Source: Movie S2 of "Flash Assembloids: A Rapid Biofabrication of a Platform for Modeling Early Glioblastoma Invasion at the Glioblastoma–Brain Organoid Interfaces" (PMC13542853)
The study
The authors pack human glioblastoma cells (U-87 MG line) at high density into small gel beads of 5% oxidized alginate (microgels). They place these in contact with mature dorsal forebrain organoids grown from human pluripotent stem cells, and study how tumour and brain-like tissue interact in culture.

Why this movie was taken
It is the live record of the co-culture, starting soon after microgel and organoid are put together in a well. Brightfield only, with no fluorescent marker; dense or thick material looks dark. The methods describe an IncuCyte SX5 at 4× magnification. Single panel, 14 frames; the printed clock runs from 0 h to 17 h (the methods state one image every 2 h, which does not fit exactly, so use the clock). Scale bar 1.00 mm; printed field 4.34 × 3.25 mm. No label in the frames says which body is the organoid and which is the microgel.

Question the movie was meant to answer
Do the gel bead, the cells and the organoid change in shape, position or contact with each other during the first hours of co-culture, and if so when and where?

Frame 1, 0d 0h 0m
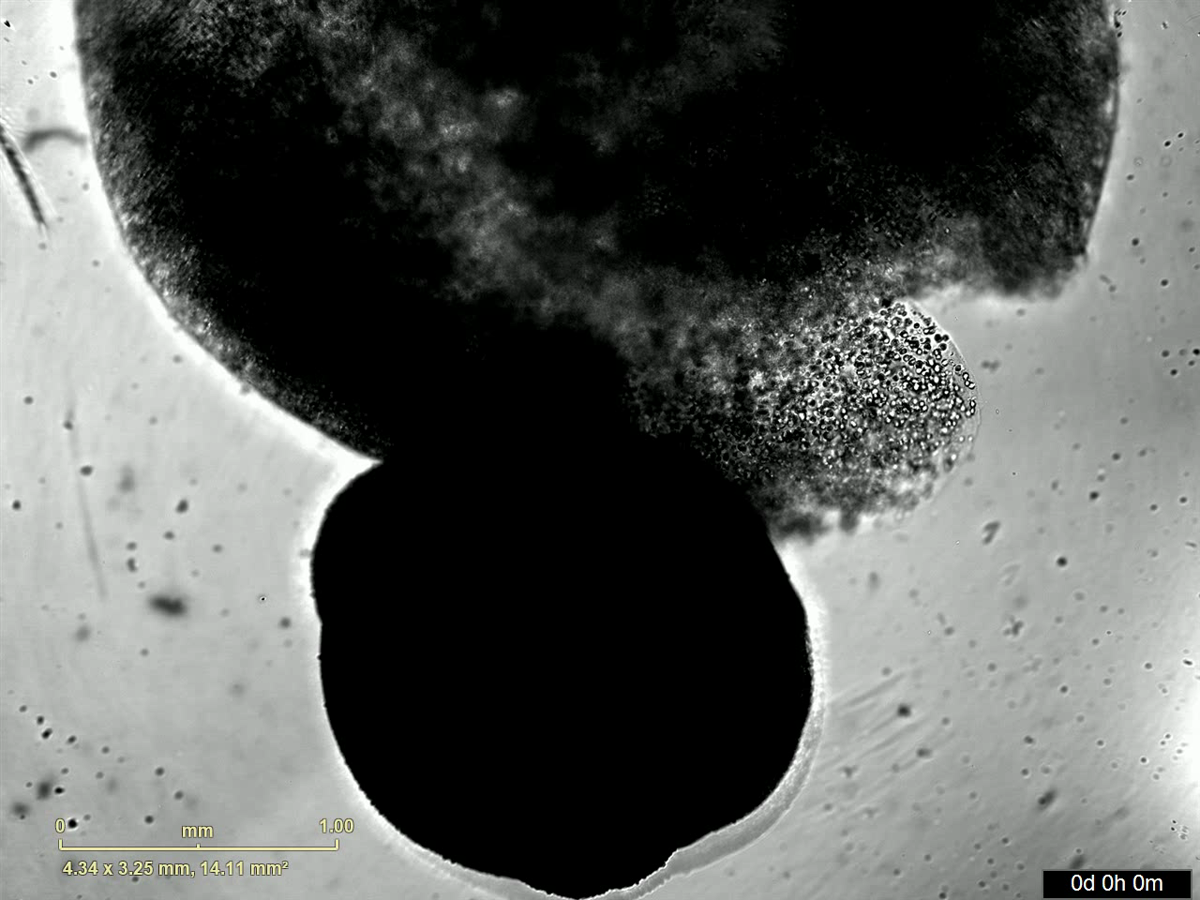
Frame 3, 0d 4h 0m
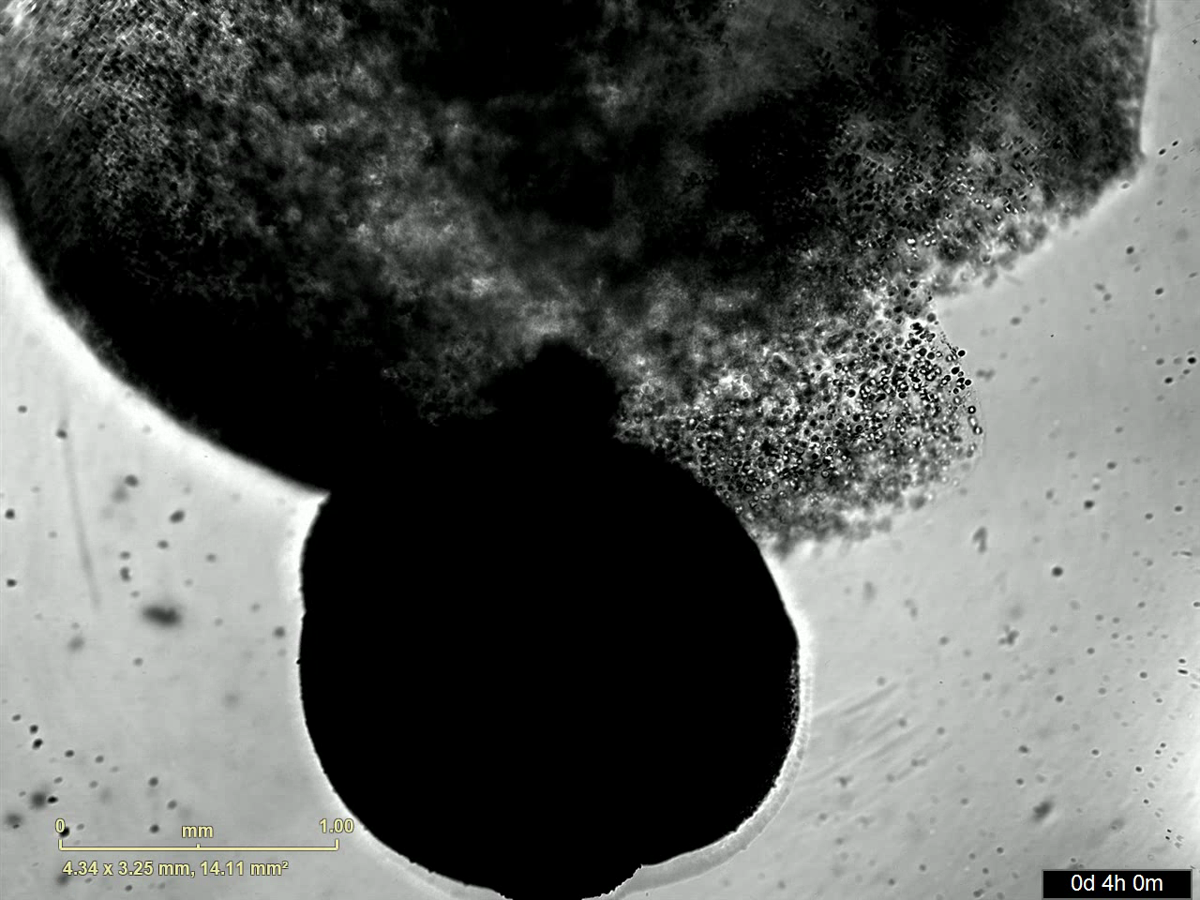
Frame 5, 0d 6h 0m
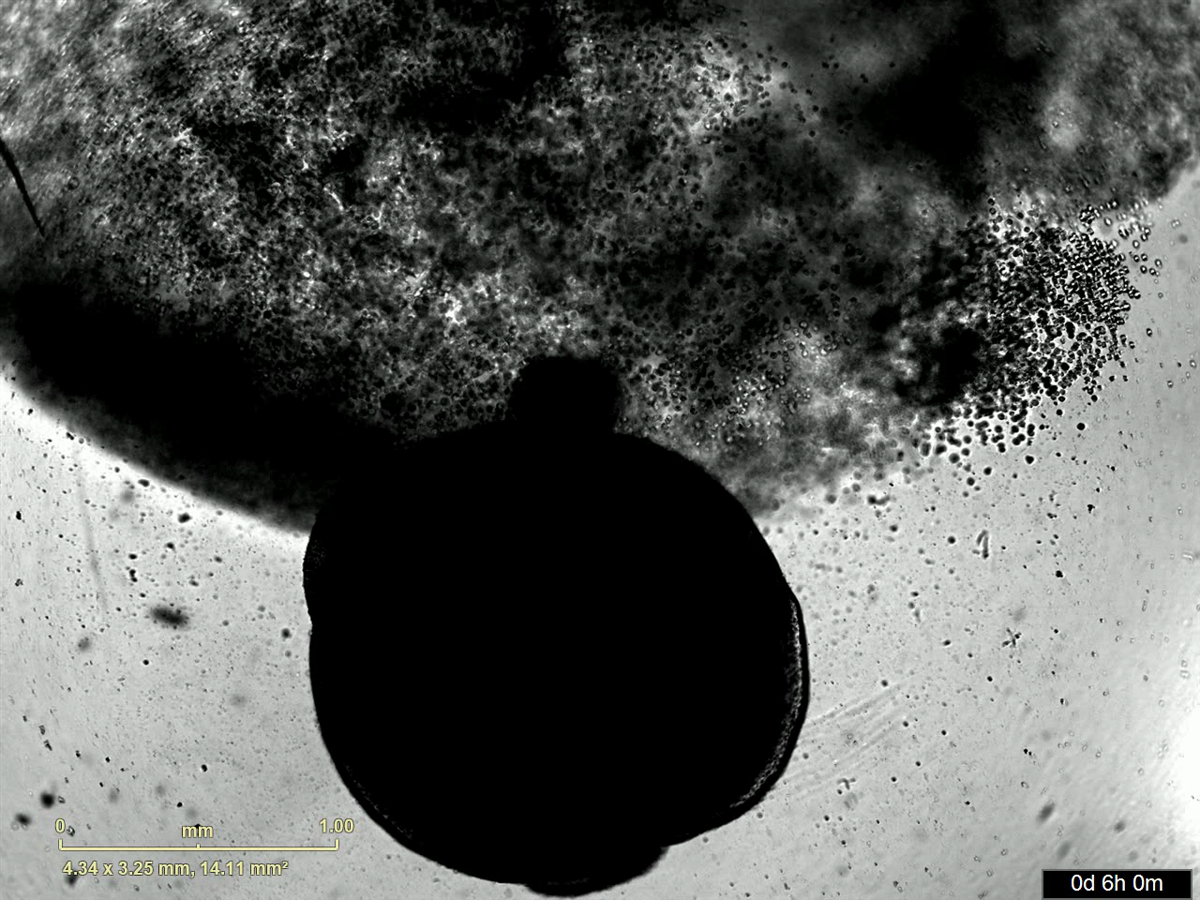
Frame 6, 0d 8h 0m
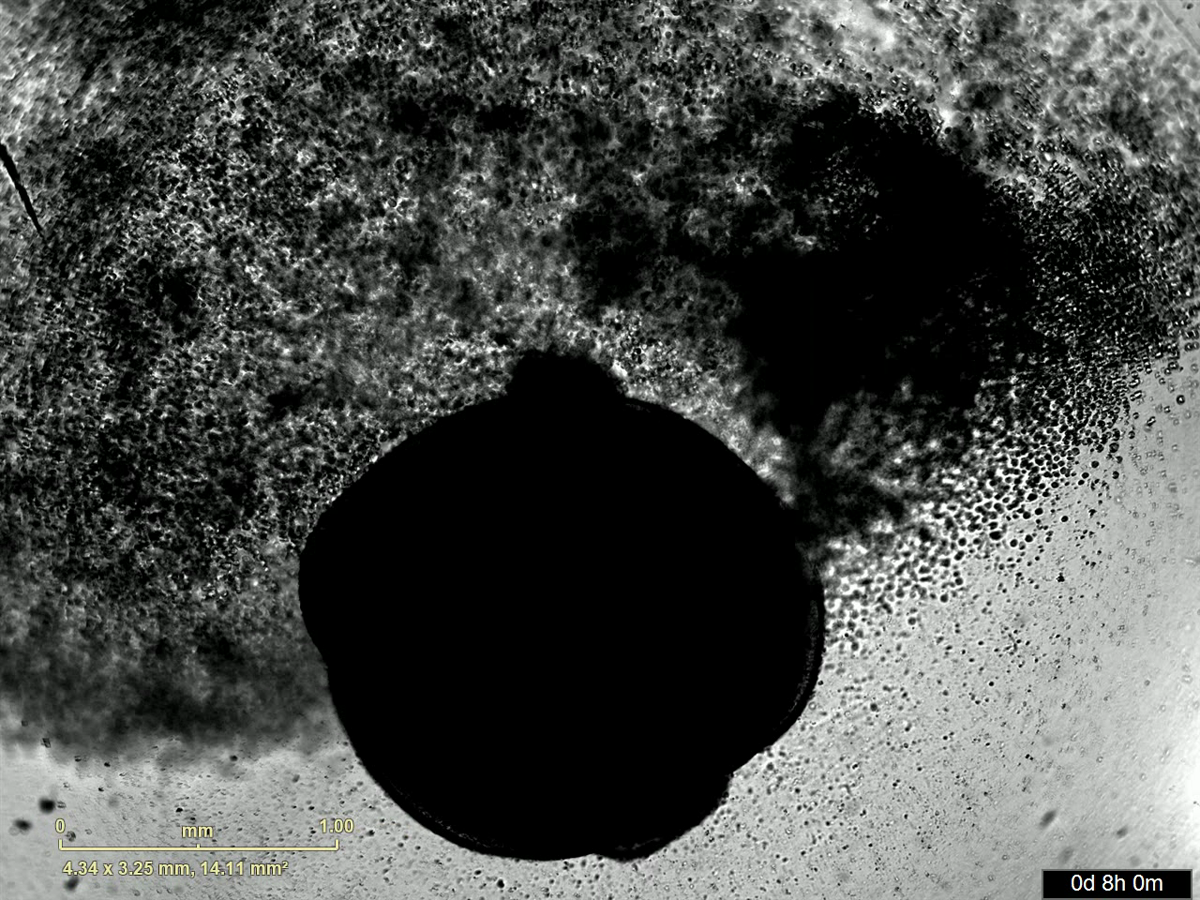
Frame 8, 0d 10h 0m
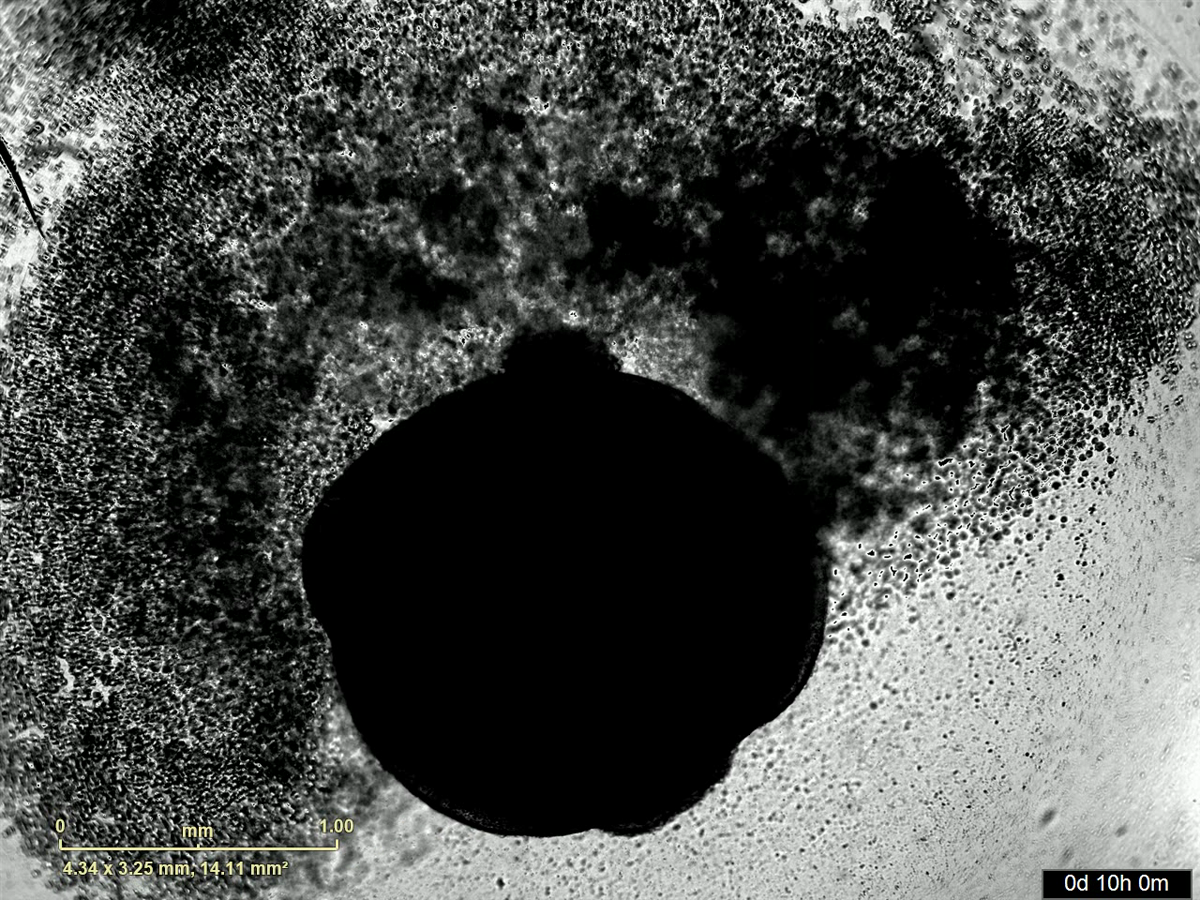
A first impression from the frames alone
The gel thins from the inside first, while its rim stays dense until it collapses. Seen: from 2 to 6 h the interior becomes translucent and single cells resolve there, while a dark, smooth-edged rim persists on the flank meeting the organoid and is lost only between 6 and 8 h. Known: calcium loss to the medium normally works inward from the surface, so simple surface erosion should weaken the rim first. Inference: either the bead is a dome that flattens while its steep edge stays opaque, or it has a firmer or more cell-packed shell around a weaker core. A core-shell bead that clears inside and then ruptures would explain slow creep followed by sudden failure. The notes describe thinning and abrupt failure, but not this spatial order. A steep curved edge can also look dark by refraction alone.

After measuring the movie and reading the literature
Tumour gel bead thins unevenly, not core-first
In the one bead filmed, one of three visible flanks, the one beside the organoid, stays dark to about 6 h while the inside clears, but the other two flanks clear early, so the movie shows patchy thinning and not a bead hollowing out inside a firm shell.

The question was whether the tumour gel bead hollows out from inside while a dense rim survives until it bursts. The decisive tests, a height map and labelled gel, do not exist for this movie, and tracking of material flow failed. What follows is one bead.

The reader was right about part of it. The lower-left flank, beside the organoid, stays black and smooth: 1.00 mm2 of dark area at 0 h, 0.60 at 6 h and 0.05 at 8 h. At 5-6 h the top-centre interior has cleared more than this flank at all four thresholds, and the flank itself clears from its inner side.

But this is 1 of 3 visible flanks. The upper-left rim clears by 4 h and is then palest at its edge; the right flank is palest outermost and clears inward. At 4 h the top centre is still mostly dark (83-97% remaining) and is not clearly ahead of the left flank (74-99%), and is far behind the right (25-55%). The pale streak that resembles a cleared core is present in the first frame. Along the left edge, clearing runs from the top down toward the organoid. Core-first order is therefore not a property of the bead.

The dark band is not a fixed wall either. In 5 of 5 parallel lines, corrected for drift, its outer edge moves 0.42-0.53 mm and its inner border 0.43-0.72 mm outward in six hours. Later a new dark patch of 0.79 mm2 forms on the right, where 0.14 remained at 5 h, so darkness need not mean intact gel.

The best reading, inferred, is a softening, cell-packed bead that spreads and thins unevenly, with the lower-left its thickest part. Methods support a dense bead of about 10-12.5 uL, and a rough fitted width of 3.8 mm suggests it was already flattened or swollen at the start. Refraction at a steep edge may contribute; as sole cause it fits poorly, since at 4-6 h the outermost 0.05-0.1 mm is paler while the left organoid edge stays sharp. A core-shell bead is not excluded, and the paler centre of Movie S1 leans that way, but that film begins after the bead has spread.

Limits: the bead runs off the frame, much is clipped to black, and focus seems to shift at 6 h.

The source text reports degradation and cell release without spatial order; its Fig. 3b could not be opened. A related paper describes the outer shell of such gels breaking down as beads fuse. What remains is uneven thinning of a dissolving gel, which is ordinary.

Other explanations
Core-shell bead with a weaker core (about 10%). For: lower-left flank, and top centre ahead of it at 5-6 h; S1 has a paler centre. Against: rim lost early on 2 of 3 flanks; top centre not ahead at 4 h; pale streak from 0 h.

Steep-edge refraction darkens the flank (about 10%, may add to the best one). For: a curved side can look dark; smooth edge. Against: as the only cause it makes the outermost edge darkest in an illustrative toy model with arbitrary coefficients, but at 4-6 h the outermost 0.05-0.1 mm is paler. Defocus could soften that edge, though the left organoid edge stays sharp; not tested at 0-2 h.

Organoid contact protects the flank beside it (about 8%). For: the persistent flank meets the organoid. Against: the right lobe also meets it and is pale from 0 h (median 101). Cannot be separated from chance in 1 bead.

Surface erosion inward (about 7% alone). For: right and upper-left profiles. Against: lower-left clears from its inner side; a thin edge would give the same profiles.

Focus, illumination or other (about 5%). Unlikely to give opposite trends by sector, but focus seems to change at 6 h and may help cells resolve there.

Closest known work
Nearest opened: PMC12697820 (passages), oxidized alginate microgels with dental cells. Same 5OA gel and self-condensation; collapse begins at day 1, and 'the outer shell of the OA microgel started to break down' by day 1 as two touching beads fuse. Differs in cells, partner and slower stated times; it describes the outside breaking down and no surviving shell.
PMC13542853 (source, opened): degradation and release without spatial order.
PMC5785987 (not opened, opening only): Raman mapping of alginate-based microspheres in vivo; a possible method.
No direct match for core-first loss in the openings returned. Left as new: only the uneven, sector-wise order of thinning in one bead, which is not a new kind of event.

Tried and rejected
Radial rim/core averaging: bead centre near the frame top, half unseen. Template tracking: mostly poor matches, no flow shown. Profile lines B-D: cross the field edge or organoid, not used for borders. Density at 0 h: clipped to black. Raw edge profiles at 0 and 2 h: no valid lines; right organoid edge control unreliable. S1 as replicate: starts after spreading. Toy optics: illustrative only. My earlier statement that the interior clears no earlier than the left flank holds only to 4 h and was withdrawn for 5-6 h.

